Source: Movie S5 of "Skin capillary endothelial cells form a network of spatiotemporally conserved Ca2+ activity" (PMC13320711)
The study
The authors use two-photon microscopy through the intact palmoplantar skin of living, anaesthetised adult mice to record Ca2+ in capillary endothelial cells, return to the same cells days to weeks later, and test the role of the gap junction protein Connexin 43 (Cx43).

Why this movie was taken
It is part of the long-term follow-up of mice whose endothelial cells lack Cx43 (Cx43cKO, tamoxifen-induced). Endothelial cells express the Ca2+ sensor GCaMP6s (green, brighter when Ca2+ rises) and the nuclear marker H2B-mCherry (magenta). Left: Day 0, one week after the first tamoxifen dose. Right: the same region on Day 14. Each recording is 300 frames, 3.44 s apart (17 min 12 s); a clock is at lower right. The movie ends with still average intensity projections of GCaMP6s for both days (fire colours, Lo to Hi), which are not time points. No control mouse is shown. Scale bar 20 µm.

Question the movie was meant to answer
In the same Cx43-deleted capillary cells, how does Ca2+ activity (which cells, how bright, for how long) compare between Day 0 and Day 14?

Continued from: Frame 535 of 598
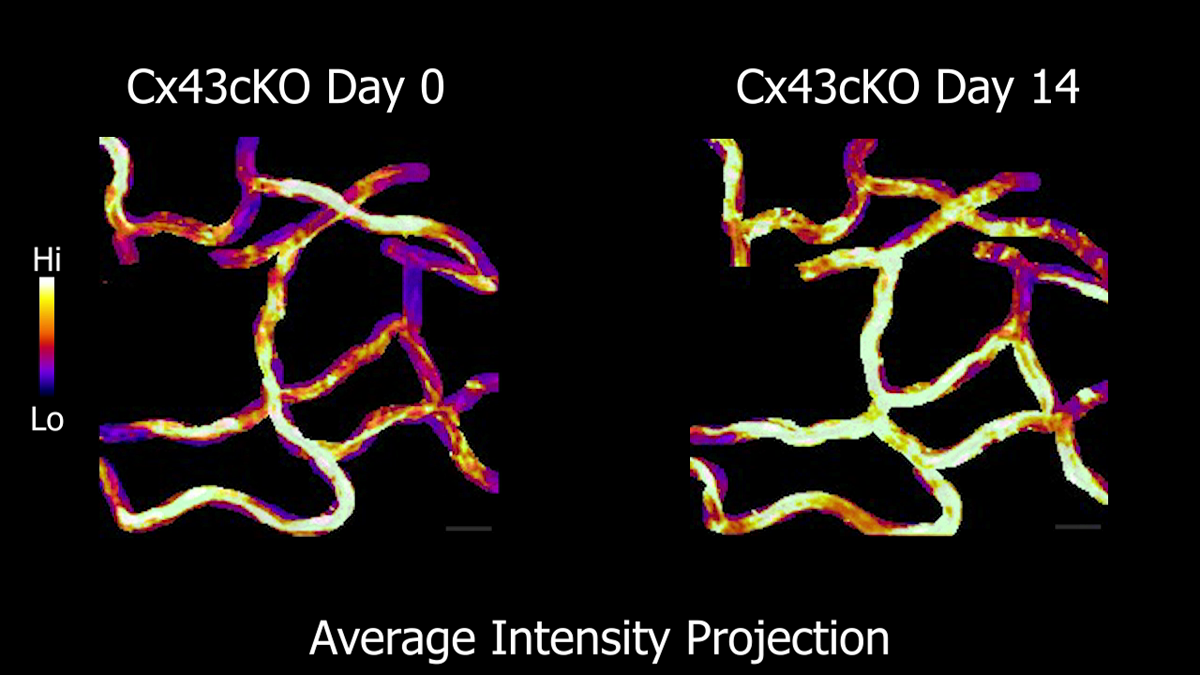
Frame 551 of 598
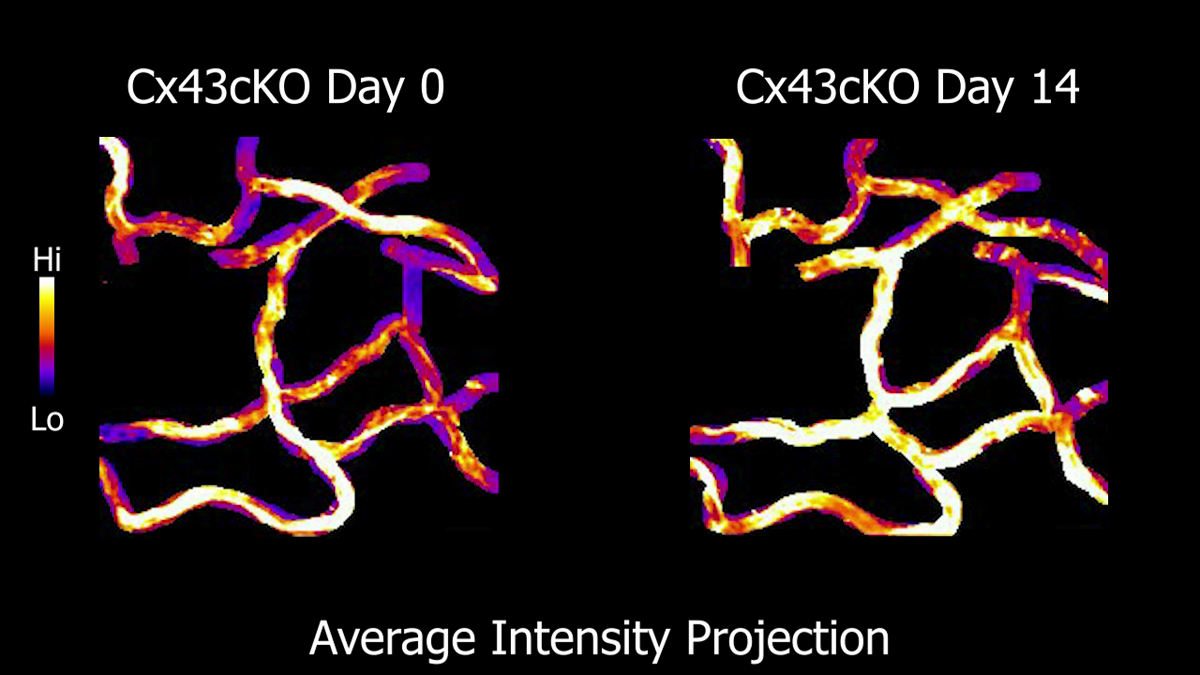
The endothelial cells show no new Ca2+ activity, and the blend is now essentially complete, so the ranking can be read from the average itself: the Day 14 gains and losses described earlier hold. The short stretch between the lower junction and the loop is split: its middle is lower on Day 14, while its end at the junction is higher, so the stretch as a whole carries about the same signal on both days although the branches joining it have gained.

Some rankings instead persist across two weeks. The upper-left capillary and the loop's right bend are high on both days, while the upper right-hand vertical stretch and the far end of the left branch stay low. Cells probably keep part of their Ca2+ behaviour through local flow or their own channels and pumps, although fixed differences in sensor level or depth would also persist. Longer plateaus in selected cells, rather than a uniform rise, best fit the live recording, but saturation hides how large the gains are.

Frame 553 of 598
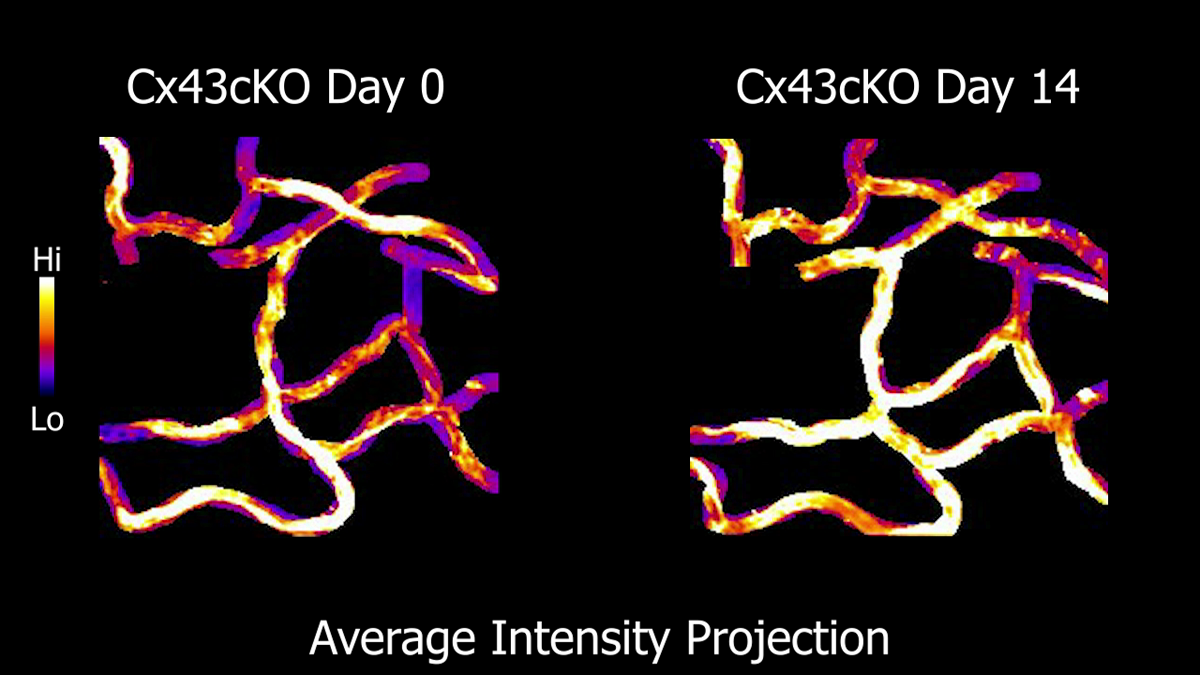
The endothelial cells show no new Ca2+ activity, and the average no longer changes, so the blend is complete and the ranking of cells can be taken as final.

One gain belongs on the earlier list: the lower right-hand vertical segment, between the oblique branch and the lower-right junction, is low to intermediate on Day 0 but near the top of the scale on Day 14. The stretch directly above it stays low on both days. In the live Day 14 recording both stretches fired repeatedly, and even the upper one once held its signal for about a minute, so event length alone does not explain the step between them. The lower stretch instead rarely fell far: its lowest live levels were more than twice those of Day 0. Tonic Ca2+ entry that pumps do not fully offset would produce such a raised floor, and more sensor would look the same. Such a sharp step between connected stretches again suggests that Ca2+ load is set largely cell by cell, and without a control mouse it cannot be assigned to Cx43 loss.

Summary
Capillary endothelial cells in this plexus run their Ca2+ largely cell by cell, with local groups that sometimes act together. Brief events, probably store release cleared by pumps, arise beside plateaus that probably need continuing Ca2+ entry. On Day 0, the lower loop stayed high for over seven minutes before part of its right bend weakened near 07:13–07:23, then recovered. The upper capillary was active for long periods, while the lower central stretch switched on and off. One site at the oblique–vertical junction fired repeatedly for about 15 s or less each time. On Day 14, the central cells stayed high for essentially all 17 minutes, as did most of the oblique and left branches. The upper right-hand vertical stretch fired irregularly, about 25 s to two minutes apart, and once held its signal for about 65 s (09:34–10:40). Activity spread outward from that capillary between 07:44 and 08:12, and along the upper capillary between 11:21 and 11:38. No wave crossed the network on either day. The final averages show cumulative signal, not new activity.

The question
The movie answers this partly. Bright signal filled about 37% of the network on Day 14 against 21% on Day 0, steadily through both recordings. Short vessel segments that were bright more than 90% of the time rose from about 5% to 25%, and the typical longest bright period from about one minute to two. The gains lie in the central, oblique, left, lower-right and lower right-hand vertical branches, mainly as a raised floor that was nearly doubled or more, not as larger or more numerous events. The upper capillary and part of the loop averaged lower. H2B-mCherry faded by nearly half during the Day 14 recording while GCaMP6s held steady, so focus drift is unlikely to explain the plateaus. Displayed brightness saturates, and sensor level, depth or display settings may differ. This movie has one region and no control, so it cannot assign the change to Cx43 loss. In the study's companion recordings, a control region revisited after 14 days kept a small, similar bright share (4% and 5%; Movie S3), and a Cx43cKO region far exceeded a control region (35% against 5%; Movie S4). Both make Cx43 loss the likelier cause, but each shows single regions.

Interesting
1. Opposite edges of one capillary tube sometimes differed in Ca2+ activity (Day 14, 07:50 and 10:26; Day 0, 09:58). Cells sharing a wall may signal independently despite similar flow. Moderately sure; optical sectioning could mimic this. Test with a membrane marker and three-dimensional Ca2+ imaging.

2. Some sites kept their rank across two weeks: the upper-left capillary and loop bend were high, the upper right-hand vertical stretch low. Local flow, pericytes or stable channel expression could set this. Fairly sure of the pattern, unsure of the cause, since sensor level may also persist. Test with a ratiometric sensor, flow measurements and repeated sessions in control and knockout mice.

3. Neighbouring cells still sometimes activated in order without Cx43 (Day 14, near 07:44 and 11:21), and separate Day 0 sites twice switched on within seconds to half a minute of each other (12:30 and 15:12). Residual connexins, ATP or flow could recruit them. Moderately sure of the order, unsure of the cause. Test with faster imaging, shuffled-timing statistics, single-cell Ca2+ uncaging and purinergic or connexin blockade.

4. The Day 14 plateaus may depend on L-type Ca2+ channels. In a companion recording of other Cx43cKO cells (Movie S7), the bright share fell from 24% to 5% after nifedipine but hardly changed after vehicle (28% to 26%). This supports Ca2+ entry in the knockout generally; it was not tested in these cells. Test by giving nifedipine while following the same plateau cells.

